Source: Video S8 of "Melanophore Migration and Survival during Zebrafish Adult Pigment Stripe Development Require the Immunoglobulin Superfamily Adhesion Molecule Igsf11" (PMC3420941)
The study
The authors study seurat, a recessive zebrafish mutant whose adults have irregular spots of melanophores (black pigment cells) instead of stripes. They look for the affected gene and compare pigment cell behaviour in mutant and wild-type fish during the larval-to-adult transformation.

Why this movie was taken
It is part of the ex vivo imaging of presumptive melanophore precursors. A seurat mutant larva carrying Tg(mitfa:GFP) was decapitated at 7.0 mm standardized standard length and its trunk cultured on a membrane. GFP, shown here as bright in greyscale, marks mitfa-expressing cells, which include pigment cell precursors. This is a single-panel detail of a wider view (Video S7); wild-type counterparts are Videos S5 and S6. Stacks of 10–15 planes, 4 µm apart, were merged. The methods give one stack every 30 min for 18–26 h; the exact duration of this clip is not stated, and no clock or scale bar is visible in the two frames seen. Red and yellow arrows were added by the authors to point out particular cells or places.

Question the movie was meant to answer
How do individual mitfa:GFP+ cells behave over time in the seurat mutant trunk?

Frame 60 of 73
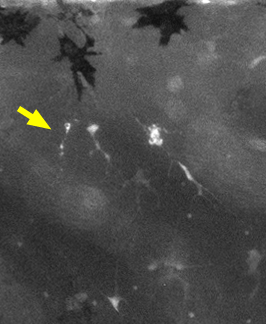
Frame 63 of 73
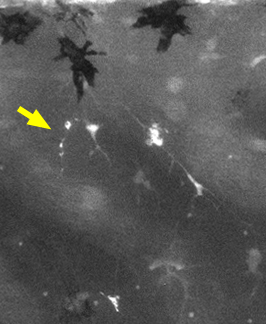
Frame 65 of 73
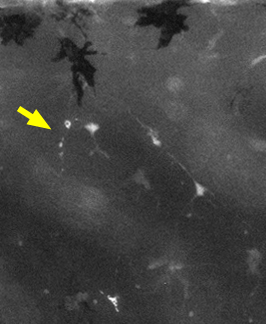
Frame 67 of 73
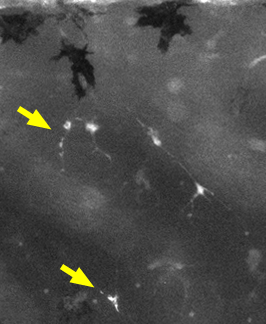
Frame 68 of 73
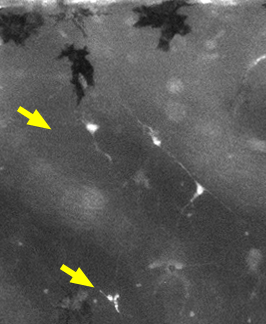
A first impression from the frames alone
Widely spaced beads and a ring lose GFP all at once, suggesting the 'fragments' are still one connected cell or are cleared in one event. Seen: from frame 60 to 67 the slender cell persists as a small GFP+ ring and several beads spread along its former length, almost unchanged in position. By frame 68 all of them are gone together, while the adjacent cell stays bright. Faint links reappear between beads at frame 67. Inference: independent apoptotic bodies would be expected to be cleared one by one. Loss across the whole length within one interval fits better with a beaded but continuous process (like pearling) whose shared membrane finally ruptures and leaks GFP, or with one phagocyte taking everything. The second and fourth lost cells also lose body and processes together, so a slow blebbed plateau followed by abrupt loss may be the common mode here. It could mean lytic secondary necrosis rather than piecemeal clearance.

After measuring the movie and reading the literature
Beaded dying cell vanishes in one time step
A dying pigment-cell precursor in a mutant zebrafish trunk broke into a ring and a row of glowing beads that held still for several hours and then all disappeared between two consecutive images, which fits one clearance or rupture event but does not show that the beads were still one connected cell.

The tests that would settle the cause could not be run: there is no dye for membrane rupture, no phagocyte label, no bleaching, and the stacks are about 30 min apart. What follows is what can be seen.

A slender mitfa:GFP+ cell thins into a ring, four beads and a small arc fragment by about frame 60. The pieces hold their places and brightness for eight frames, and 6 of 6 are gone at frame 68. Signal in the old footprint falls from 63.5 grey levels to zero within error, while the cell beside it stays as bright and sharp. Frame 12 is shown again as 18, but nothing is repeated near this event. In the clip, 4 of 5 dying bodies lose nearly all signal in one interval; the right-hand cluster loses about 57%.

The interpretation is partly right. For this cell, independent loss of the pieces is very unlikely. That does not make them one cell. Beads A and B are joined, the ring-A link is no clearer than blur, and the gap before bead D is at background, yet D goes with the rest. The links said to reappear at frame 67 are no stronger than before.

One unlabelled phagocyte is the simplest cause: zebrafish microglia engulf a dying soma in about 27 min, so abruptness at this sampling cannot separate engulfment from rupture. No phagocyte is seen. Rupture keeps some support from GFP held to the last frame and a one-frame ghost of the bottom cell, though digestion could give that too, and separate apoptotic bodies can also lyse.

The pattern is not the rule elsewhere. Of five multi-piece bodies in the S7 overview, chosen by a detector of sudden loss, three lose measured pieces together, two of them with material left nearby, and two do not. The one wild-type dying cell loses its lumps at different times. With one explant per genotype, no genotype difference can be claimed.

The source paper already describes the core: its legend names fragmentation followed by rapid, presumably macrophage-dependent clearance and arrows this very cell. Figure 8 shows only a neighbour before and after. An earlier paper on the same preparation shows the same kind of death and warns that longer culture kills more cells; by matching Figure 8 by eye, this loss falls near 30 h, beyond the stated 18-26 h (inference). What remains new is the measured synchrony in one cell.

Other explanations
1. Lytic rupture of a still-connected beaded cell (about 22%). For: GFP flat or rising before a one-step loss; A-B joined; thin processes go with the body in the lower-left cell; the bottom cell leaves a faint diffuse ghost at frame 72 (11.6 +/- 0.6 against 85.3 before, shape correlation 0.66, gone at 73), seen in 1 of the 4 abrupt losses. Against: no C-D link above background; ring-A not separable from blur; no ghost in the slender cell. The ghost could equally be GFP being digested in a phagocyte.
2. Near-synchronous rupture of separate pieces (about 10%). Separate apoptotic bodies can lyse. Against: piece sizes differ greatly, and wild-type fragments go one by one.
3. Detachment or wash-off of loose debris from the cultured trunk (about 5%). Nothing tests it.
4. Focus shift, exposure or splice (about 2%). Against: landmarks and neighbour sharpness unchanged, duplicates only at 12/18. One other S7 body, 324,104, is lost in the same interval, but the other cells go at different times.
5. Uptake by the adjacent GFP+ cell (about 1%). It puts out faint processes toward the site after frame 67, but gains no clear GFP.

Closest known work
PMC3420941 (opened by passages): nearest; same movie and same cell, reports fragmentation then rapid, presumed macrophage clearance. Left as new: only the measurement that this cell's pieces go in one interval.
PMC3098192, Budi et al. 2011 (opened by passages): mitfa::GFP+ cells in the same explant system die by fragmentation, with a video of three lost in a kita mutant; longer imaging raised cell death throughout the explant. Simultaneity not addressed in the passages read.
PMC4553390 (opened by passages): zebrafish neurons bead along the axon after laser ablation and one microglial cell takes the soma in about 27 min. Different cell type and trigger, labelled phagocyte.
PMC4490561 (opened by passages): dying monocytes make 'beads-on-a-string' protrusions whose beads shear off. Same shape, in vitro.
PMC12401683 (opened by passages): separate apoptotic bodies can lyse under NINJ1 control, so lysis need not imply continuity. Cultured macrophages.
PMC10110399, PMC3780720 and PMC8720079 were seen in search only.

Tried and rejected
Focus, exposure and duplication explanations. A diffusing GFP halo at frame 68: none, but diffusion would clear it within the interval, so this is not evidence against leakage. Bead continuity by mean-image profiles with sideways controls: A-B joined, C-D not, ring-A undecided. Visible phagocyte in contrast-stretched frames: none, and no positive control for an unlabelled phagocyte exists. Automated sudden-loss detector on all four movies: finds the known losses, but many hits, especially in wild type, are moving cells, so its counts were not used as rates. Piece-by-piece check of six S7 candidates, with the slender cell as positive control: it removed 218,98 and 335,210 from my earlier list of supporting cases.

